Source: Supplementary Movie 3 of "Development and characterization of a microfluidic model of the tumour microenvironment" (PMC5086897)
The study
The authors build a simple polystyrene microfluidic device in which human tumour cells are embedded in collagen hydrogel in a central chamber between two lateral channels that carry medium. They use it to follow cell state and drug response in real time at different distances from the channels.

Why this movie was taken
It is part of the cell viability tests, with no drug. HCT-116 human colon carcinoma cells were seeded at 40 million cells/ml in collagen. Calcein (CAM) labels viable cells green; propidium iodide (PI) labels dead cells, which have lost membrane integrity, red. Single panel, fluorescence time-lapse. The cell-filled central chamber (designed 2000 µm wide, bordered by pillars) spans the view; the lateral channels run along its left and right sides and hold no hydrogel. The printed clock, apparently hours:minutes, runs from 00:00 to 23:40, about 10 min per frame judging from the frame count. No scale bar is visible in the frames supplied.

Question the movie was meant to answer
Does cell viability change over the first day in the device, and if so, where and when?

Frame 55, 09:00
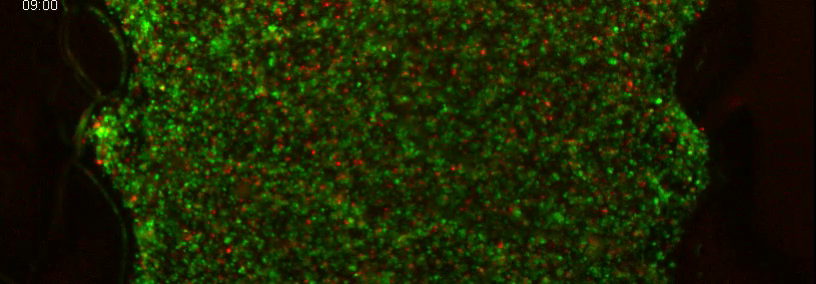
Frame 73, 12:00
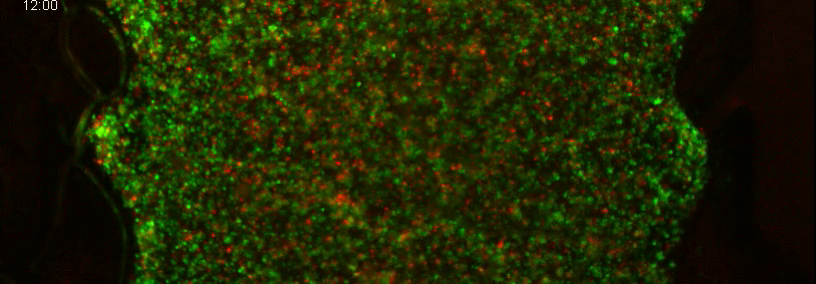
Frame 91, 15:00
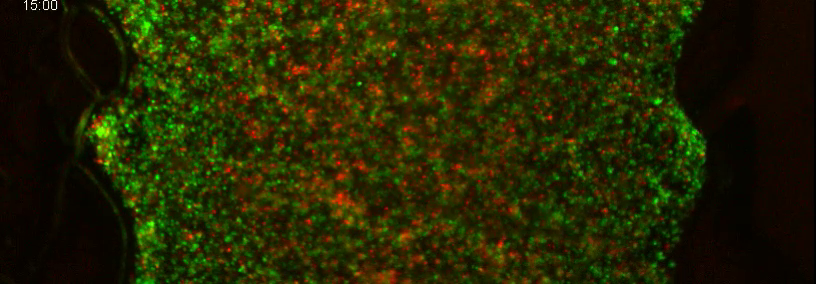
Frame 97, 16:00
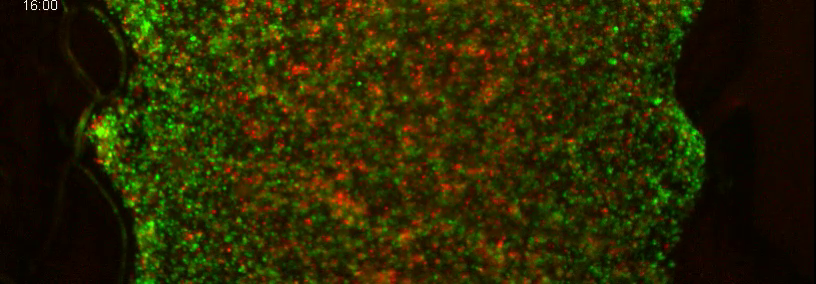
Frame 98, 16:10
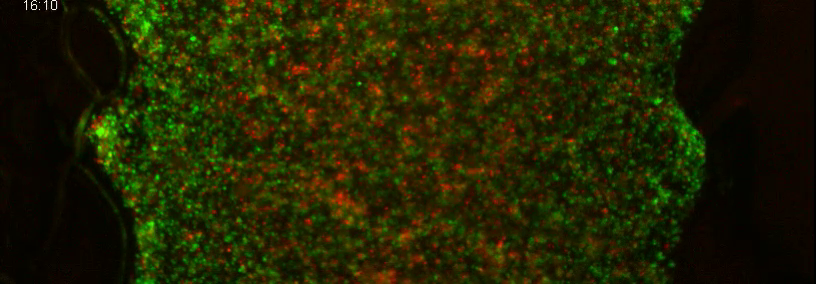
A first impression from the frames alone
A calcein-positive core cell or small group sends out a pointed shape, stretches and seems to move while neighbours die. Seen: a rounded calcein patch becomes star- or Y-shaped by about 06:40, stretches into a thin beaded streak between about 08:40 and 12:00, and by about 15:00 the brightest part is a compact body offset from the original position by very roughly 40 µm (chamber taken as 2 mm wide). Nearby cells hardly move. Inference: this may be an escaping or matrix-invading cell, which would be notable because most HCT-116 cells here stay round and in place, and it happens as the core begins to fail. Alternatives are two cells at different depths brightening and fading in turn, or a cell fragmenting.

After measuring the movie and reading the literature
Apparent escaping cell: two stationary patches swapping brightness
In the dying middle of a dense gel of colon cancer cells, one bright live-stained patch seems to stretch and move about 40 µm, but both ends were there from the first frame and stayed within about two pixels of their places, while only a faint bridge between them came and went.

Not testable here: depth, nuclei, membranes, and a second copy of this condition. So what fills the bridge described below stays unknown. Everything concerns one event.

Does a living cancer cell crawl out of the dying core? The best match to the description is a bright calcein patch at x≈445, y≈110, right of the chamber centre, with a second body about 40 µm above it. The sequence is visible: Y-shaped at frame 41, joined to the upper body by a thin curved arm around frames 65-81, and later outshone by the upper body.

But both ends exist from frame 1. The lower node holds its position to within 0.1 px from frame 29 to 101 and remains at the end at about half its starting brightness. A kymograph shows two bands exchanging rank near frames 75-90. Two fixed spots fit the patch better than a node plus a moving spot (R² 0.649 against 0.599), and adding a third fixed spot does as well as adding a mover (0.685 against 0.680). The differences are modest. The reader's refutation test, one fixed cell fading while another brightens, is largely met.

Against this reading, the gap fills and empties in order along the path at about 6 µm/h, and the upper body's peak shifts about 4 px for a time. PI rises in and beside the gap as green leaves it, though PI is rising throughout the core. A slow cell process, or a third cell that brightened and died, would fit. Calcein brightening before PI is not general: 0 of 307 core spots.

How unusual is it? None of 311 surviving core tracks (740 started) moved over 5 px; a control recovered 29 of 60 injected movers, so this test has about half sensitivity. Ordered advancing ridges occur in 10 of 391 core peaks and 27 of 420 flank peaks, and more often in reversed time. They are not peculiar to the core. A stricter scan does not flag this event, so it gives no rarity. The offset runs along the chamber and slightly away from the nearer channel, which does not support escape.

Movie 4 is too short and at the edge. Figures 3, 4 and 6 and the passages read report bulk death, proliferation and apoptosis, with no moving HCT-116 cell. The nearest paper opened reports 30-100 µm protrusions by other cancer cells at 21-25 µm/h.

Verdict: the shape change is real in the pixels, the movement is apparent, and a short-lived process at one site remains possible but unproven.

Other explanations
1. A stationary cell extends a real process about 25-30 µm long that then retracts, breaks or dies (about 18%). For: ordered half-rise at about 6 µm/h; continuous ridge f65-81, later broken. Against: no membrane, nuclear or z data; similar ridges score in flank and reversed time; red rises locally as it vanishes, which also fits a dying third cell.

2. A cell or fragment moves from node to top (about 6%). For: ordered rise and fall; 4 px shift of the upper peak. Against: node and destination are present at start and end; mover+node fits worse than two fixed ends. The offset is mainly along the chamber (dx≈−3, dy≈−11 px), slightly away from the nearer right channel, so it does not support escape.

3. A cell brightens in calcein in place just before PI. As a general behaviour this came out against: 0 of 307 core PI-onset spots. It remains possible for the bridge alone.

4. Drift, focus or splice only (about 4%). Drift excluded; local z-change cannot be tested.

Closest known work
Nearest opened: PMC10605924: cancer spheroid cells extend 30-100 µm protrusions into collagen, extending and retracting at 21-25 µm/h. Same: length scale. Different: cell lines named in the passages read, spheroid with basement membrane, 3-4 times faster. PMC7713081 (opened): similar device, U-251 glioblastoma cells leave hypoxia when one channel is blocked at 4 million/ml; different line, density and days of culture, with true population displacement. PMC3534040 (opened): EMT-induced A549, Panc-1 and MKN-1 extend protrusions in collagen. PMC9030013 (opened): nanotubes between mesothelioma cells, stretching as cells move apart; here the ends do not part. PMC5086897 (source, opened): bulk core death only. PMC3510407: listed, not opened. Left as new: nothing established; at most one unverified HCT-116 process in a failing core.

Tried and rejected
Drift: too small after f40. Peak tracking for movers: 0 of 311 surviving core tracks (of 740 started) moved over 5 px. Positive control added: of 60 synthetic movers injected in the core, the tracker followed 29, lost 29 and missed 2. So the zero is meaningful only at about half sensitivity, and for bright movers. SVD against a synthetic mover: did not discriminate. Calcein pulse before PI: 0 of 307 core. Bridging-plus-swap scan, full set: 2/1709 core (both one site), 0/2160 flank, and the event itself is not flagged, so my earlier use of it as a rarity figure (random subset) is withdrawn. Ridge scan is loose: its hits look mostly like unrelated blobs, and time reversal is an imperfect null because core green fades. Not runnable: z-stack, nuclear or membrane label, replicate of the same condition.

